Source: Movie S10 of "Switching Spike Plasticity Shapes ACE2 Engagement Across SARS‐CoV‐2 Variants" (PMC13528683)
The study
The authors film single purified spike trimers from the ancestral virus and nine variants with high-speed atomic force microscopy (AFM), and separately measure their binding to the ACE2 receptor. The spikes are soluble ectodomains locked in the prefusion form by proline mutations, with an inactive furin site.

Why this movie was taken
It is one of twelve raw-data movies, one per spike preparation. The caption names no variant; if the movies follow the paper's order, this is Omicron BA5, but that is not certain. There are no cells: the protein lies on mica in buffer at room temperature, and the trimers analysed have their three receptor-binding domains (RBDs) against the mica. There is no fluorescence; in AFM, brighter normally means taller. The coloured dots and lines appear to be manual tracking marks. The authors tracked the three RBD tips and the spike centre, but no key says which colour is which. The imaging area is 80 × 80 nm (100 × 100 pixels), about 160 ms per image; each image seems to appear twice in the file. The scale bar length is not stated.

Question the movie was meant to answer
How do the RBDs of this spike move over time, and how far do they lie from its centre?

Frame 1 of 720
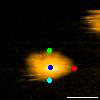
The system is a single SARS-CoV-2 spike ectodomain: three S protomers around a shared axis, each with an S1 head carrying an RBD on a flexible hinge above the S2 fusion core. On virions, an RBD hinges up to expose its ACE2-binding surface and down to hide it from receptor and antibodies. Here the prolines and inactive furin site block the fusion refolding, so what remains to watch is RBD flexing and whole-molecule drift. With no ACE2 present, the movie asks how far the RBDs reach spontaneously, although contact with the mica may restrain or splay them.

At this moment the trimer sits adsorbed as one compact mound, tallest beside the central mark, probably the S2 stalk side standing above the mica. The three peripheral marks, presumably RBD tips, lie at its rim at unequal distances, roughly 10, 14 and 19 nm if the view spans 80 nm. That suggests an asymmetric trimer, but the probe broadens its outline and no separate RBD lobes are resolved. Streaks along one unmarked flank suggest protein moving between scan lines, or being pushed by the probe. A second particle, probably another spike, is cut off at the field's edge and looks similarly unsettled.

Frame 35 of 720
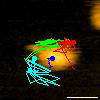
The trimer stays adsorbed while its periphery keeps rearranging, as expected if the RBDs swing on flexible hinges around a stable S2 core. Over roughly 3 s the centre's track shifts about 7 nm. The neighbouring particle shifts the same way, so part of this is probably sample or scanner drift.

The tips behave unequally. The RBD tip facing the neighbour moves around the rim early, then stays in a small patch. The one on the far side repeatedly crosses 20 nm or more and returns. The third sweeps back and forth along the rim between them. Real protein accompanies some of these excursions: a low lobe extends from the far flank, withdraws, and later a streaked lobe appears on the opposite side of that flank. The unequal distances at the start were therefore a passing state, not a fixed asymmetry.

The longest jumps seem too large for one RBD hinge. Whole-trimer rocking, probe pushing or swapped tip identities could contribute.

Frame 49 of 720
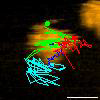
Within about a second, the trimer changes from one compact mound into a lobed, spread-out form. The mound first stretches and tilts, then a lower lobe separates on the side away from the neighbour's level, with an RBD mark at its edge. A second arm bears the neighbour-facing tip, and a streaked third lobe appears, vanishes almost entirely, then returns broad. Streaks mean that lobe moves faster than the scan lines can follow.

The tall summit fades meanwhile. That probably means the S1 heads splay on the mica while the S2 stalk tilts or wobbles, which weakens my picture of a steady core; probe pushing could do the same. Approximate centre-to-tip distances are now 17, 17 and 19 nm, so the RBDs are more evenly spread.

The last sideways jump, about 10 nm, is shared by the neighbour and all the marks, so it is mostly field displacement, not hinge motion. The third tip's extra outward reach is a better candidate for real flexing.

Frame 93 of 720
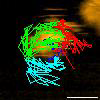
Over about 3.5 s the trimer alternates between spread and compact states, so the splaying I described was reversible. The streaked third lobe settles into a smooth, compact mound, a lobe pushes out again on the flank away from the neighbour, and the mound re-forms before blurring once more. This fits loosely held S1 heads gripping and releasing the mica while the three protomers stay together.

The third RBD tip travels furthest, sweeping around the rim by roughly 25 nm and ending near the far-side tip's old territory. The neighbour-facing tip moves the same way around the rim, while the far-side tip, previously the most restless, makes a smaller move in that sense. Shared turning suggests the trimer partly rotates on the mica, with extra swing in the third arm. That makes hinge flexing alone a weaker explanation than I proposed, though swapped tip identities remain possible.

Fresh streaks now appear beyond the neighbour-facing tip, perhaps a fast-moving S1 lobe or protein dragged by the probe.

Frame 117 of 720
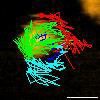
The trimer keeps turning on the mica as one body over about 2 s, in the sense I described last time, while its arms flex and slip on top of that turning. The neighbour-facing RBD tip first reaches outward, then in the last 0.6 s or so slides about 15 nm along the rim, away from the neighbour. The far-side tip moves the same way round toward the place the first has vacated. Both end about 15 nm from the centre, whose track has become fairly steady, so the three protomers probably pivot around the S2 core.

The third tip breaks the pattern: it is marked below the mound, then about 30 nm away on the outer flank roughly 0.3 s later. That is too far for one hinge, so a swapped identity or a brief slip is likelier.

The streaks near the neighbour vanish early. The mound later broadens on the opposite flank with fresh streaks, suggesting loosely held S1 there. The neighbour shifts outward, perhaps partly drift.

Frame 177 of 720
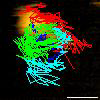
The trimer first pauses its turning, then shifts across the field as a unit, with its RBDs still spread. Over about 4.8 s the neighbour-facing and far-side tips mostly keep the rim positions they had just reached, while the third tip works along the opposite side. The earlier rotation therefore looks like a step between resting contacts on the mica, not continuous spinning.

The centre stays steady for roughly the first half, then jumps about 7 nm within 0.8 s and creeps about 4–5 nm further. The neighbour shifts in a similar direction and almost leaves the field, so much of this is probably drift, not the spike walking.

Drift cannot explain the shape changes. A streaked lobe beside the neighbour-facing tip gives way to a smooth, compact mound, which later elongates and streaks again at the same end. An S1 head there is probably loosening its grip repeatedly, perhaps helped by the probe, while the trimer holds together.

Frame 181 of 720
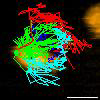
The trimer makes no real leap here; the imaged field shifts by roughly 25 nm in about one image. The spike and its neighbour move together in the same direction and by a similar amount, and the neighbour re-enters as a broad particle. That fits a drift or re-centring step and confirms that the earlier near-loss of the neighbour was mostly drift. The neighbour-facing tip's long new track is mostly this offset, so only distances from the spike's own centre are informative.

Real reshaping follows in the next image, about 0.16 s later, while the neighbour stays nearly still. The third RBD mark jumps about 15–20 nm along the outer flank, and the neighbour-facing tip moves roughly 8 nm outward to lie close to it. The mound stretches into a pointed arm there, and a faint low lobe appears beneath. An S1 head has probably swung or slipped on the mica. The two tips move toward each other, so rigid turning cannot explain this; probe pushing or mark assignment still could.

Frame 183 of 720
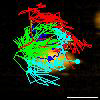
The trimer switches the side on which it reaches out, within about one image (roughly 0.16 s), while the field also shifts sideways. The neighbour slides about 8–10 nm out through its edge but keeps its position along that edge. This shift is therefore at right angles to the earlier step and does not undo it. The spike's mass moves the same way by a similar or somewhat larger amount, roughly 10–15 nm, and the far-side RBD mark moves about 11 nm. Most of the displacement is probably shared field movement, with some rocking or slipping on the mica, although the two particles are imaged at different moments of the scan.

Field movement cannot explain the change of shape. The outer pointed arm disappears and a lower, tapered arm extends on the opposite flank. The far-side RBD mark sits at its end, roughly 22 nm from the central mark. Real protein supports this reach, but it is long for RBD hinging alone; a splayed S1 head, a tilted trimer or probe drag probably contributes. The other two tips are too buried in old tracks to place securely.

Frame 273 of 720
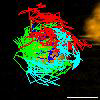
Over about 7 s the trimer keeps its S2 core nearly in place while its three arms sweep the mica around it. The central mark strays only several nanometres where it can be seen. The far-side RBD tip first holds its long reach, sliding back and forth along a rim arc about 15 nm long and some 20 nm from the centre, then also moves inward. Repeated visits show that this reach is a lasting, if mobile, splayed state rather than a single probe kick.

About halfway through, a low lobe appears on a previously little-used flank with a second tip at its edge; that tip then ranges along that flank toward the far-side tip's arc. The remaining tip works closer to the core than before. Loose S1 contacts are probably shifting one by one, although partial rotation or swapped identities remain possible.

The neighbour all but leaves, then comes back abruptly about 5 s in and stays broad and streaked. Over the next image or two the spike leans the same way: protein dims on the far-side flank and a low lobe shows briefly on the opposite one, so a short field shift or rocking could be involved. The spike soon regains its old place while the neighbour stays in view. The neighbour's return is therefore probably partly its own movement, or another particle arriving; it is no longer a safe drift reference.

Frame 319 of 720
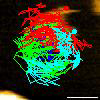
The trimer is mostly carried across the field here, with real reshaping of its arms on top. Over about 3.7 s the neighbour slides some 20 nm along its edge of the view, and the spike's mass leaves its long-held centre in the same direction. A much taller body, perhaps aggregated protein, enters from the opposite side. Three objects moving alike point to drift, so the neighbour is a better reference again than I judged last time.

The spike did not simply translate. A tall patch near the old core, probably S2, stays for about 1.6 s, then dims as the neighbour slides and is gone by about 2.6 s. A diffuse lobe shows on the flank away from the neighbour around that time. By the end, protein is smeared toward the neighbour's side, with one RBD mark at a streaked arm's end and another about 20 nm away. This suggests loosely held S1 heads slipping or rocking, perhaps dragged by the probe. The central mark is obscured, so centre-to-tip distances cannot be read.

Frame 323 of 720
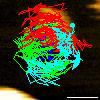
The trimer pulls in the streaked arm from the last note and settles back into a smoother, rounded mound within about 0.3 s. First the arm broadens, still streaked, with its RBD mark still at the end. In the next image the streaks are gone, and smooth protein curves around the flank from the mound's outer end to the other visible RBD tip. An S1 head that was moving faster than the scan lines has probably regained a grip on the mica.

The arm's tip mark swings roughly 20 nm or more along the outer edge, away from the neighbour, though old tracks hide its exact end point. The other visible tip moves only about 5 nm, so the two now lie perhaps 30 nm apart instead of 20.

The tall body pushes only several nanometres further in, so residual drift could explain the small move but not the swing. The swing is too long for one hinge; whole-trimer rocking, probe drag or mark reassignment probably contributes.

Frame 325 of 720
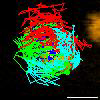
The trimer makes no leap of its own here. Within one image (about 0.16 s), the whole imaged field steps back by roughly 20 nm, reversing the earlier drift. The neighbour slides back along its edge by about that much, the tall body leaves the view, and the spike's protein vacates the flank it had just occupied and reappears near its old centre. A re-centring of the scan would explain all three better than three particles letting go of the mica at once. It also supports the reading that the preceding excursion was mostly drift.

One RBD tip's track gains a straight run of 20 nm or more in the same direction, so most of it is probably this offset rather than hinge motion. Another tip mark now lies on the opposite flank, at the edge of the returned mass. Some reshaping may accompany the step, but dense old tracks hide the mound's outline and the central mark, so neither flexing nor centre-to-tip distances can be judged.

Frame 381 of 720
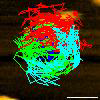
The trimer rests near its usual place for about a second, then drift carries it back toward the upper rim while its S1 heads keep reworking their contacts. Within the first 2 s the neighbour's trailing edge slides about 20 nm toward its corner, and protein on the spike's opposite flank fades over the same stretch. That loss is therefore mostly transport rather than S1 heads letting go.

A low, streaked lobe then comes and goes beside the neighbour-side arms. One RBD tip fills in that upper rim, while another slides back and forth along the adjacent side, a strip up to about 30 nm long including old tracks. The neighbour's edge creeps only several nanometres further meanwhile, so these repeated passes and intermittent streaks suggest a loosely held head that slips and regrips, probably with some whole-trimer rocking.

Near the end, a rounded mound appears farther out, with an RBD mark at its edge roughly 35–40 nm from the older central marks. That is too far for one RBD hinge. The neighbour is almost lost in its corner and a tall body has entered on the opposite side, so continued drift probably carries the spike. The banded rise across the mica is probably height-levelling around that tall body, so the mound's brightness is not evidence of greater height.

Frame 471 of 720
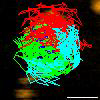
The trimer is carried outward for another 0.6 s or so, then returns to its usual place in a single image and spends most of these 7 s with its three RBD tips working over ground they already cover. At that step the outlying mound vanishes, protein shows again around the old central marks, the tall body leaves and the neighbour comes back by 20 nm or more. All three objects shift together, so this is another re-centring after drift and leaves little need for slipping by the spike.

Afterwards the tracks mainly thicken inward, in three broad sectors: the upper rim, the flank below the neighbour and the opposite side. The S1 arms are therefore probably flexing and slipping around one preferred resting orientation, not rotating steadily. Dense marks hide the centre, so reach cannot be measured.

The neighbour then creeps roughly 12–16 nm back toward its corner. By the end protein has faded around the old centre and shows faintly at the upper rim, which fits slow drift beginning again. In the last image, separate streaked bands appear some 35–40 nm from the core on the far side, without a matching jump of the neighbour. This is probably a loosely adsorbed newcomer moving during the scan; it is too distant to be a hinged RBD.

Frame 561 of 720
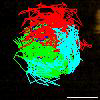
The trimer is carried one way and then stepped back, while its three arms keep working over largely familiar ground. For roughly the first 2.7 s its protein shows increasingly at the upper rim, the neighbour slips out of its corner and a tall body grows at the opposite edge. Then, within one image, the upper-rim protein and tall body disappear, the neighbour shows faintly roughly 10 nm or more further along its edge, and protein shows through gaps nearer the middle of the spike's tracks. All this fits another drift-and-re-centring cycle, not the spike walking.

Around that step, the RBD tip on the flank below the neighbour reaches several nanometres of new ground at that flank's far end, then fills it in. This could be residual field offset, or an S1 arm slipping around the rim.

The streaked newcomer is gone within about half a second, supporting weak adsorption. Later the neighbour extends some 8 nm further into view for about a second and withdraws while the tracks barely spread, suggesting the spike stays confined around its resting orientation, though its outline and reach remain unreadable.

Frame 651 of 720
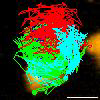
The trimer goes through a drift excursion and an abrupt field step in about 7 s, and its arms go from bunched to widely spread. In roughly the first 3.5 s it is carried toward the neighbour's edge. The neighbour all but leaves, and two RBD tips reach new ground on the neighbour's flank, with marks only about 6 nm apart. Streaked patches then appear on different sides of the spike, each for an image or two. They are probably loosely adsorbed protein, though a fast-moving S1 lobe could be among them.

By about 4.8 s the neighbour is back in its corner and protein shows at the upper rim. Just after 5 s the field steps within one image: the neighbour moves about 24 nm along its edge, and spike protein emerges beyond the old tracks at the end away from the upper rim. The neighbour only creeps a few nanometres further in the remaining 2 s. The upper-rim tip's track extends inward in the same direction, so most of this is probably transport of the whole trimer.

The step cannot explain the spacing. Within the last second the two lower tips separate until they lie nearly 30 nm apart, one at the end of a smooth mound, while the neighbour stays nearly still. S1 heads have probably slipped apart on the mica, perhaps with some trimer rotation, though swapped identities remain possible.

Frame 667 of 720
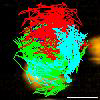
The trimer's arms close up and then spread again within about 1.3 s, so the wide spacing in my last note was a passing state. The neighbour's main body stays within a few nanometres, so this is mostly the spike's own movement and not another drift step. The RBD tip at the end of the mound swings about 20 nm along the outer rim in 0.2 s or so, closing its gap to the tip on the neighbour's flank from nearly 30 to about 10 nm. It lingers there for some 0.4 s, then slides back, reopening the gap to roughly 25 nm. The partly covered central mark shows twice. Just after the swing, the swinging tip lies about 21 nm from it and the other about 23 nm; after the gap reopens they lie about 17 and 28 nm away. One arm shortens as the other lengthens, which rigid turning about the centre cannot produce.

A low, streaked lobe appears beside the swinging tip and fades. A small lobe then shows beside the other tip, which pushes several nanometres outward. The mound persists on the opposite side throughout, so loosely held S1 heads probably slip and regrip around a better-anchored part. Probe drag or mark assignment could still explain the long swing.

The neighbour streaks and breaks into bands meanwhile, so it is loosely held too.

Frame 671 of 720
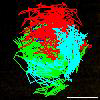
The trimer is carried back beneath its old tracks by a step of the whole field, not by its arms letting go. Within one image, its mound vanishes from the outer end while the neighbour slides about 25 nm along its edge toward the upper-rim side. A hint of brighter protein shows through the tracks about that far from the mound's old summit. A shared displacement fits re-centring, reversing the slide that had exposed the spike, so that exposure was mostly drift.

One image later the neighbour is almost gone from the view, and the hint of spike protein is lost too. Further field movement is the simplest explanation, but the neighbour gripped the mica loosely and could have detached. The spike may be hidden under dense marks, or have moved with the neighbour.

The thin lines now seen where the mound and neighbour lay are mainly older tracks uncovered, not new RBD excursions. Flexing and centre-to-tip distances cannot be judged here.

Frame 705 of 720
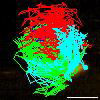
The trimer is still on the mica and still mobile: over about 2.7 s, one RBD tip works outward and along the flank facing the neighbour's usual edge. Its track first makes a small excursion beyond the old rim and partly retreats. In the last second or so it pushes out again farther along, ending about 11 nm from that first excursion and several nanometres past its old ground.

Real protein follows this time, because a smooth lobe emerges beside the mark at the end. That makes loss of the spike, which I left open last time, unlikely. An S1 arm has probably slipped outward, or the trimer has rocked toward that side.

Drift could also have carried the whole spike there. A streaked body, probably the neighbour, enters near the upper rim midway but soon fades, leaving no steady reference. The other two tips and the centre lie hidden in old tracks, so neither pure hinge motion nor reach can be established.

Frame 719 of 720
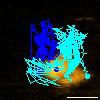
The trimer is still one assembly at the end, displaced from its usual place with an arm extended. Two of the three RBD tracks stop being drawn, so the protein now seen is uncovered rather than new, confirming that the spike was not lost. Its central mark, visible for the last half second or so, lies beyond the dense patch of its own track. This favours transport of the whole trimer, probably by drift, as part of the outward move I described last time.

Over about 1.1 s the remaining marked tip slides another 7 nm or so in the same direction. A low lobe beside the core fades, returns, and finally joins the arm in one broad, streak-edged mass, so S1 contacts are probably still slipping while the trimer holds together. Centre-to-tip distance is now readable, at roughly 25 nm, long enough to suggest splaying or tilting on the mica rather than RBD hinging alone. The other two reaches can no longer be compared.

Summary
Three S protomers share an S2 core, and flexible hinges let each RBD tip move separately. Over about 57 s this single trimer stayed associated while its outline kept changing.

- 0–9 s: it went from a compact mound to a lobed, splayed form by about 4 s and back again. All three tips then shifted the same way around the rim, suggesting partial rotation on the mica.
- 9–45 s: the tips mostly kept to three broad sectors, seen in the tracks at 14 and 45 s. Streaked lobes came and went, probably loosely held S1 heads slipping and regripping.
- 14, 26, 31, 40, 50 and 53 s: the field stepped within a single image, by about 21–26 nm where measurable. The first five steps went the same way, several after slow drift the other way; the last reversed. This fits re-centring of the scan. Another recording from the same study shows single-image steps of similar size along the same axis.
- 52–53 s: two arms closed and reopened with little neighbour movement.
- 56–57 s: the displaced trimer still had an extended arm.

The centre track finally spans at least 23 nm across and about 44 nm along the drift direction, including a part under another track. The trimer did not stay at a fixed point in the field, and the field steps and drift account for much of that spread.

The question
The movie answers partly. The tips move irregularly, alternating between local fluctuations and jumps of 10–20 nm within one or a few images, with no lasting rotation after about 9 s. Readable centre-to-tip distances are about 10, 14 and 19 nm (frame 1), 17–19 nm (frame 49), about 22 nm for one tip (frame 183), about 21 and 23 nm for two tips (frame 653), 17 and 28 nm for the same two (frame 665) and about 25 nm for the last marked tip (frame 719). The late readings use a partly covered central mark. Frames 651–667 best separate arm movement from drift.

It cannot give a reliable average, because old tracks hide the centre for most of the movie. Tip identities, probe broadening and mica contact are uncertain. It shows neither up/down RBD states nor any difference between variants.

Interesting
1. A reach too long for one hinge. Earlier high-speed AFM of ancestral spike on mica found RBDs 10–20 nm from the central axis, whereas in cryo-EM structures the RBD centres lie only about 3–5 nm from the central helices (PMC9789309). Arms here reach 22–28 nm, with protein beside the marks, which could mean whole S1 heads separate or the trimer tilts. Moderately sure of the reach, unsure of the cause. Test with disulfide-locked RBDs or S1–S2 crosslinks, and at lower probe force.

2. One early turn, then a preferred orientation. By about 9 s the tips had shifted roughly a quarter turn, and they largely kept those sectors. This could be a step between mica contacts. Three roughly 120° shares were also seen for ancestral spike (PMC9789309). In a threefold molecule a one-third turn looks like relabelled tips, and marking tips by sector would itself produce sectors, so confidence is low to moderate. Test by tagging one protomer, for example in a mixed trimer, or by changing the surface or salt.

3. Two arms closing and reopening (28 to 10 to 25 nm, about 1.3 s). This could reflect transient contact between S1 heads, independent slipping or probe drag. Low confidence. Test by analysing tip-to-tip distances in many drift-corrected trimers at several forces and scan directions, then with the RBD–RBD interface locked or blocked.

